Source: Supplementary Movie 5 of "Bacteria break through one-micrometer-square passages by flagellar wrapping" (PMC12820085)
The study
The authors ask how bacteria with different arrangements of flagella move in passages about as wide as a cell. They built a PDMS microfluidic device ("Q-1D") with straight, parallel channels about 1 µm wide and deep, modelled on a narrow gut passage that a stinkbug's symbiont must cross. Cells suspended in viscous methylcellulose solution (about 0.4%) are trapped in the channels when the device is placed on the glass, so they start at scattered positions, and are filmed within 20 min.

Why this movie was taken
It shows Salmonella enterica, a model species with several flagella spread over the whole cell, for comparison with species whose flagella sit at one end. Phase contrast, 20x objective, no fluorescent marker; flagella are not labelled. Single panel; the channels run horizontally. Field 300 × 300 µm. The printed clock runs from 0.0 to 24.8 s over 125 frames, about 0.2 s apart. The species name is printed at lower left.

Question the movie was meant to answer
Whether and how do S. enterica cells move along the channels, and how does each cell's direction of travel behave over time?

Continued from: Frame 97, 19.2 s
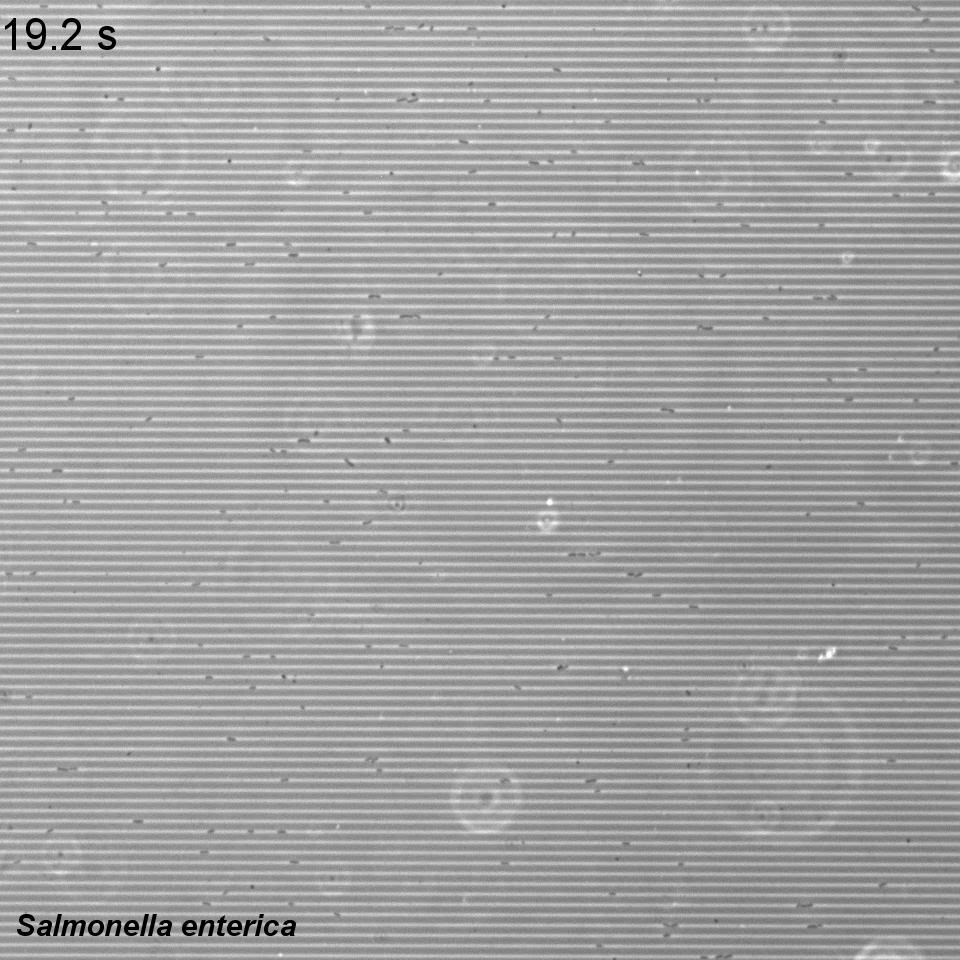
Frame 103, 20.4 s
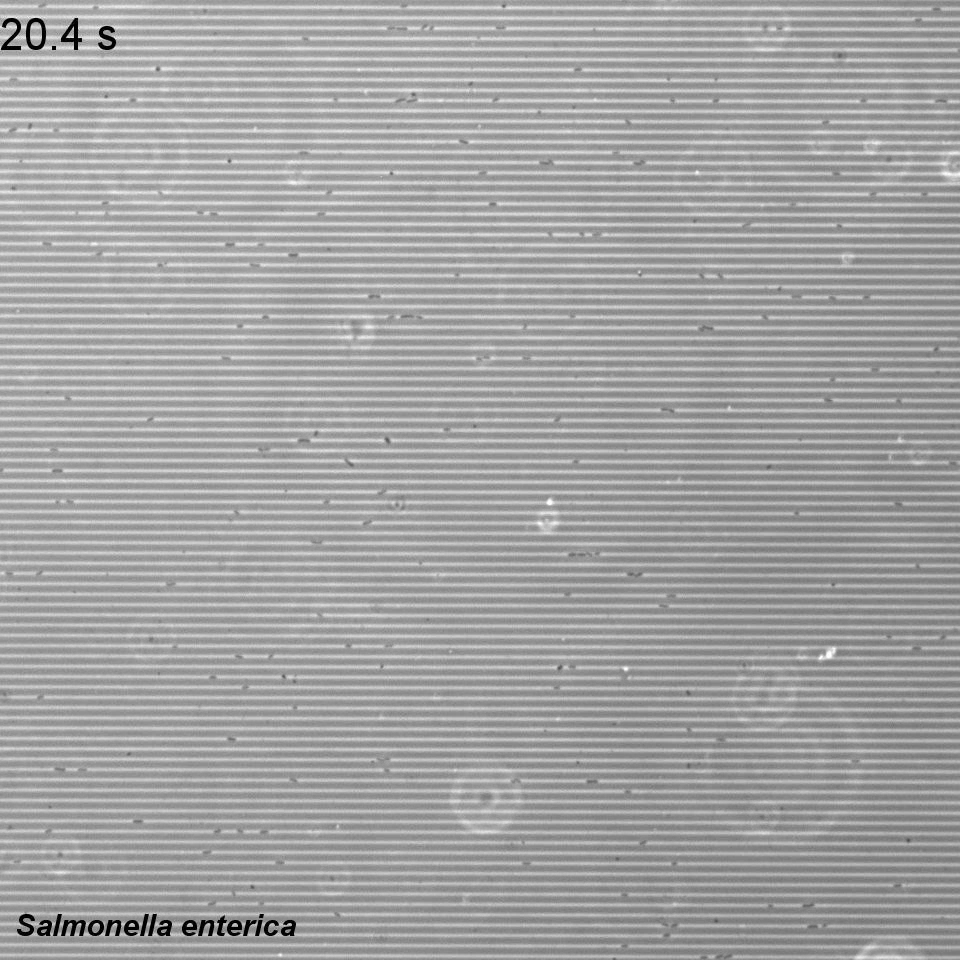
Crowded *Salmonella* cells can free themselves without the whole group dispersing. In one channel, a tight cluster that looked like two bodies resolves into three cells by about 20.0 s; overlap had hidden the third. The middle cell stays almost still while the outer two leave in opposite directions, ending about 11 µm either side of it. That distance is too great for elastic recoil, so each departing cell probably has a working bundle. One of them is clearly longer than the others, which identifies it: it swam in, touched the cluster near 19.4 s and left the way it came, so it reversed. The other two look alike, so I cannot tell passing from backing out. A touching pair elsewhere also parts, to about 13-14 µm.

The four-cell row barely changes, so some groups stay jammed or inactive for at least a second.

Free swimmers mostly hold their heading. In one channel, two cells in file advance about 10 and 7 µm while a third comes toward them by about 15 µm (12 µm/s). A few cells turn in open channel; one swims 6 µm, turns near 19.8 s and comes 5 µm back, more than 80 µm from its neighbour. The oblique cells remain in place.

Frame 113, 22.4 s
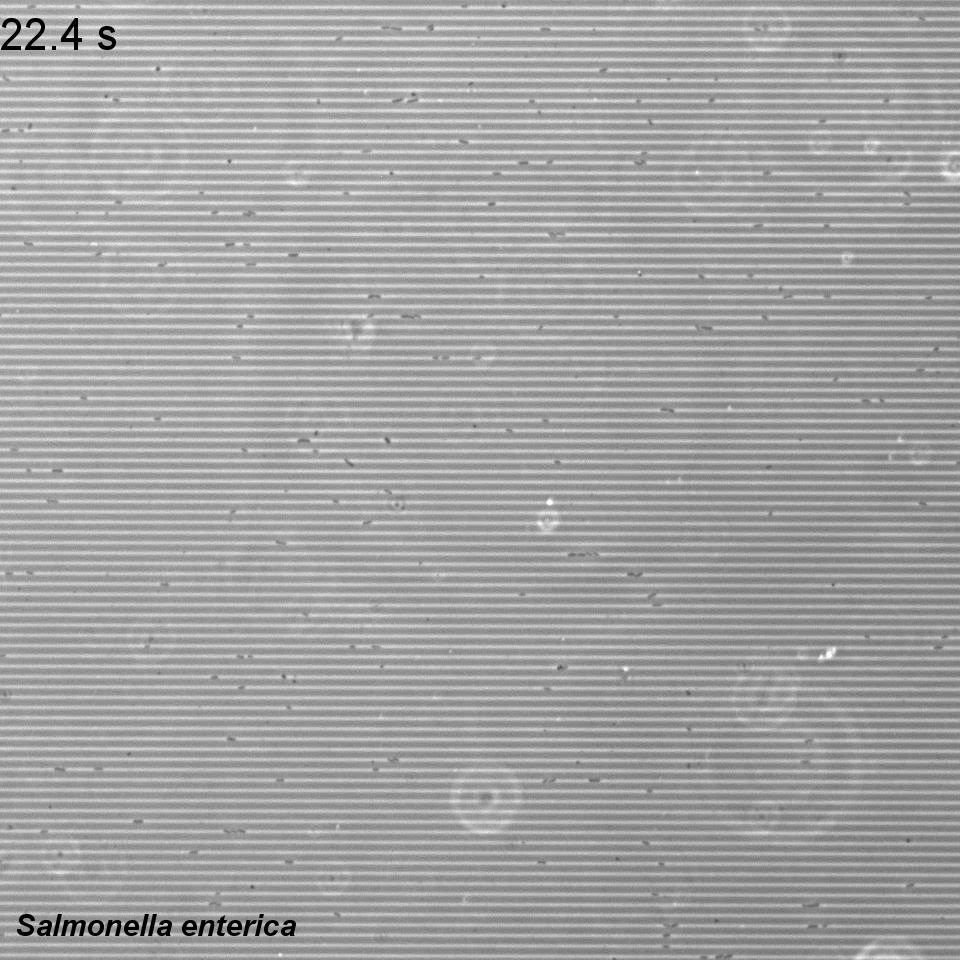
Spontaneous reversal is common among these *Salmonella* cells: about 23 of 104 moving cells turn back in these 2 s with no neighbour close by, so propulsion often switches ends without a collision. Among three cells in one channel, the middle one swims about 13 µm one way until about 21.4 s, then returns at a similar speed to near its starting point, while the cell ahead keeps going, covering about 19 µm and leaving open channel in front. The longer third cell turns too, coming back about 4 µm. A bundle re-forming at the opposite pole would explain these turns, and comparing only the two end frames would have hidden the middle cell's excursion. In another channel a cell over 80 µm from its neighbour swims 13 µm and returns 4 µm.

Swimming also gathers cells together. The facing cells tracked earlier have just met, the lone one after about 21 µm. Two cells elsewhere swim 8-10 µm onto a stationary one and remain there for about a second, and three others converge into a tight group. Conversely, a touching pair parts to about 8 µm.

Most other free swimmers end farther along. The four-cell row and oblique cells remain in place.

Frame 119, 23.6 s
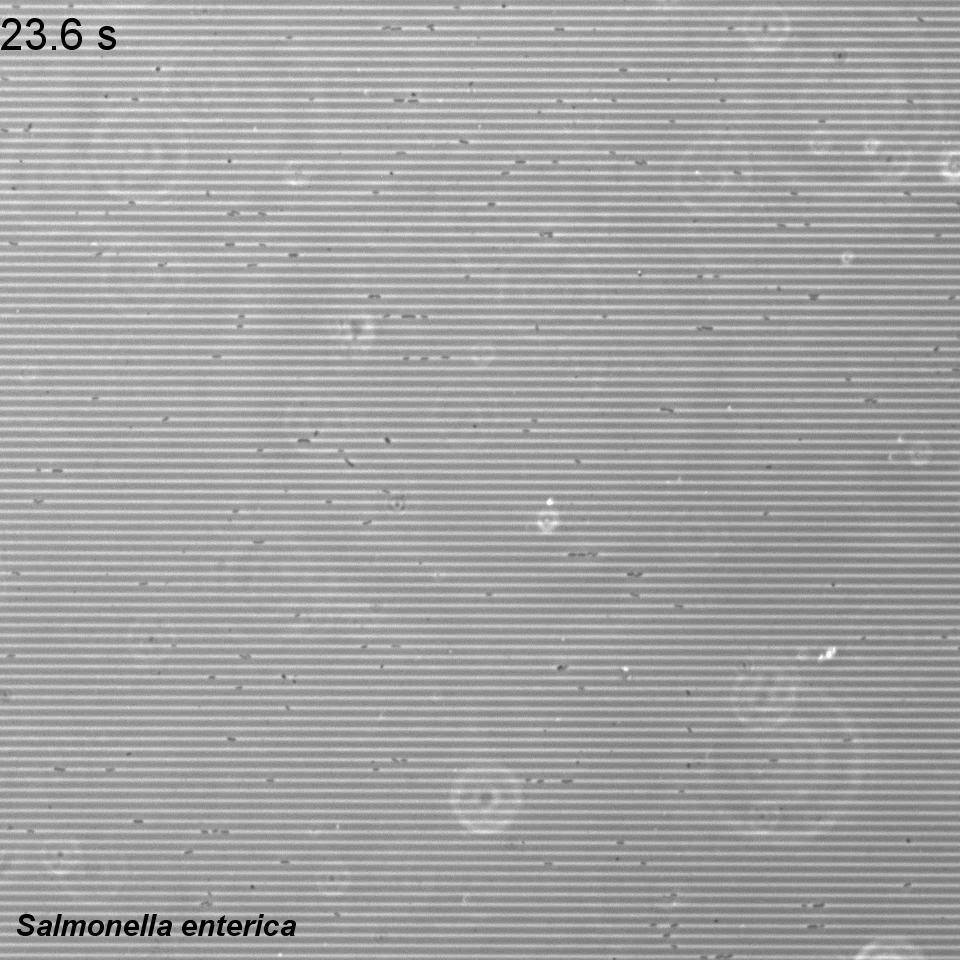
Most *Salmonella* swimmers keep their heading, and opposing swimmers keep meeting in a single channel. In one such channel, a long cell and a shorter one about 12 µm apart converge and merge near 23.0 s into one compact, very dark body scarcely longer than a cell. The two bodies lie side by side across the channel, so this is overlap and not an end-to-end stop. The joined body then drifts only 2-3 µm in the long cell's direction, perhaps because the two bundles push against each other or because wall drag rises. The cells have not separated by 23.6 s, so they may yet pass, jam or back out.

Other pairs narrow their gaps from about 21 to 8 µm, with both cells swimming, and from 16 to 5 µm, almost entirely through one cell's movement.

Contact remains reversible: a tight group resolves into three cells spaced 6-7 µm apart, though their identities through the overlap are uncertain. Free swimmers in nearby channels cover about 12 and 10 µm in opposite directions. About four of some 80 movers turn back untouched, one swimming 6 µm before it turns near 23.4 s and returns 2 µm. The four-cell row and oblique cells remain in place.

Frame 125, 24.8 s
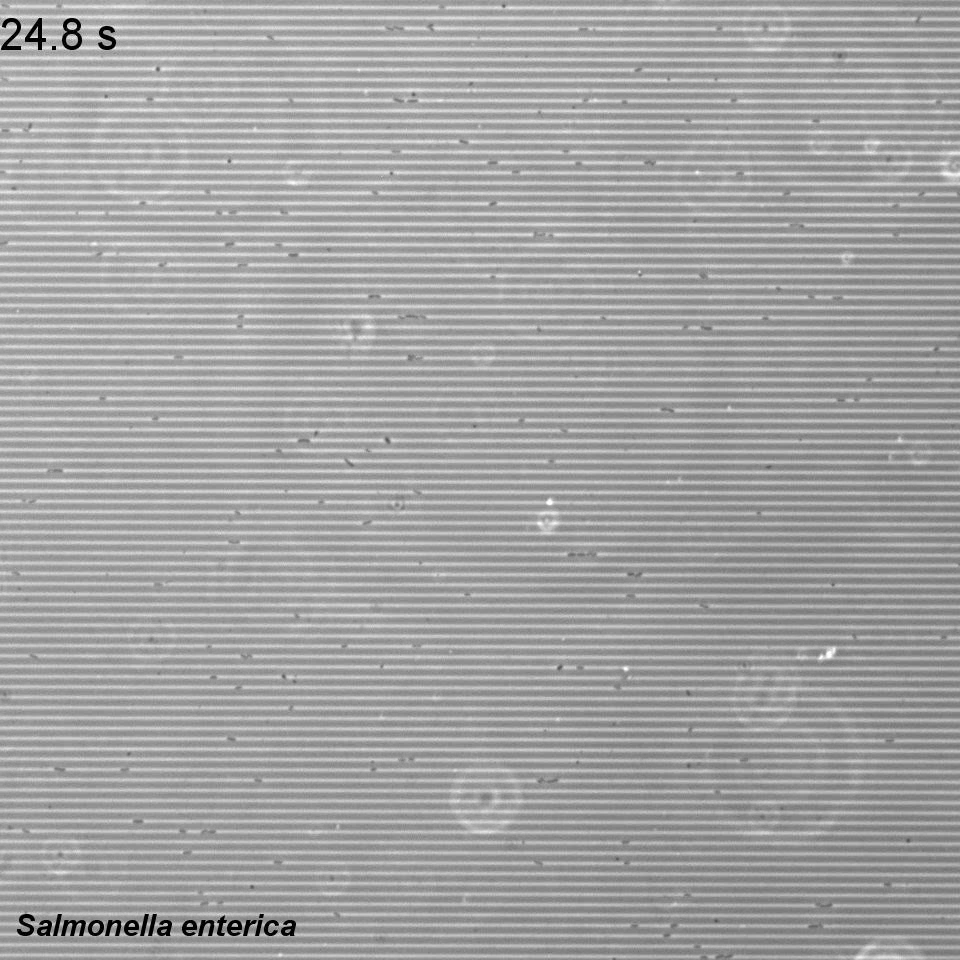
Two *Salmonella* cells squeeze past each other completely, so neither had to reverse to get free. The compact body that formed near 23.0 s lengthens around 24.2 s, resolves into two cells by 24.6 s and leaves them about 8 µm apart. The long cell and the short one have exchanged sides, each going on in the direction in which it arrived, so their bundles probably kept pushing through some 1.5 s of overlap. In another channel, a touching pair moves off the same way by about 9 and 5 µm, so only one shared heading is needed to break contact there.

The two pairs last seen about 8 and 5 µm apart have now met, and the three recently separated cells gather again. Free swimmers cover about 12-13 µm in either direction, while one far from any neighbour swims 5 µm, turns near 24.2 s and returns 7 µm.

Over 25 s, confinement has left most cells able to swim, but few keep one heading: nearly every swimmer I could follow turns back at least once, typically after about 3 s and 12 µm, and mostly without contact. Collisions have mixed outcomes. The four-cell row and oblique cells remain in place; with flagella unlabelled, bundle switching remains inferred.

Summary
*Salmonella* cells remain self-propelled in channels about as wide as their bodies, and they shuttle to and fro along the only axis available. Rotary motors turn flagella that probably bundle behind the cell and push it. From the first seconds, cells swim in opposite directions in neighbouring channels and beside motionless cells, which rules out bulk flow as the main driver. The fastest reach about 15 µm/s, but a typical run averages about 4 µm/s. Runs end in turns that usually happen with no other cell near (first near 0.8 s; then throughout). A pause of about 0.4 s is typical, as expected if a bundle loosens and re-forms at the opposite pole. The same study's flagella-labelled movie shows this in one *S. enterica* cell: its filaments spread, sweep to the other pole and re-bundle within about 0.2-0.3 s, and the body backs away without turning round.

Neighbours sharing a channel collide throughout. Some stay together, some leave in file, one identifiable cell rebounds (1.8-3.2 s), and others overlap side by side and pass (1.6-2.0 s and 22.8-24.8 s, identified by contrast or length). Roughly a third of the bodies followed for at least 20 s, including oblique cells, stay put; they are probably wedged, attached or non-motile, and a few may be debris.

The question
*S. enterica* moves along these channels under its own power, and its direction does not persist. Of 77 moving cells followed for at least 24 s, 72 reversed at least once (retracing 3 µm or more), with a median of three reversals. Of 440 such turns, 360 had no other cell within 10 µm for a second either side. Complete runs last about 3.3 s and 12 µm at the median, mostly 1-8 s, though a 25 s movie cannot capture the longest. Forward and backward runs largely cancel: net displacement is about a quarter of the path swum, and about as many cells end displaced one way as the other (36 and 41). A few persist; one swims some 170 µm without turning. Individual turns over a few micrometres are certain; merged cells lose identity, so rates are approximate. How cells reverse is inferred here, because flagella are unlabelled, and without the other species this movie cannot rank performance.

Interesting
1. Opposing cells can pass in a channel nominally one cell wide. Soft walls or spare depth might allow it, limiting traffic jams. I am confident of passing in two meetings, less so in others. Mixing two fluorescently labelled strains, and comparing rigid channels, would show how often it happens.

2. The walls turn tumbling into back-and-forth swimming, so a cell explores a short stretch repeatedly instead of crossing it. Motor switching is the obvious cause, but jammed *E. coli* lacking CheY can also reverse, by rolling the bundle over the body (PMC7326100). I am sure of the turns and unsure of the cause. Labelled flagella in a *cheY* mutant would test it: turns in open channel should largely vanish if switching drives them, while reversals at obstacles might remain.

3. Still and fast cells coexist throughout. In other work, *Salmonella* populations contain motile and non-motile cells through a nutrient-tuned bistable switch (PMC4173784), so some still cells may lack flagella; jamming or sticking is equally plausible. I am sure only that both behaviours coexist. A flagellin reporter, combined with motility measured before loading, would separate these.

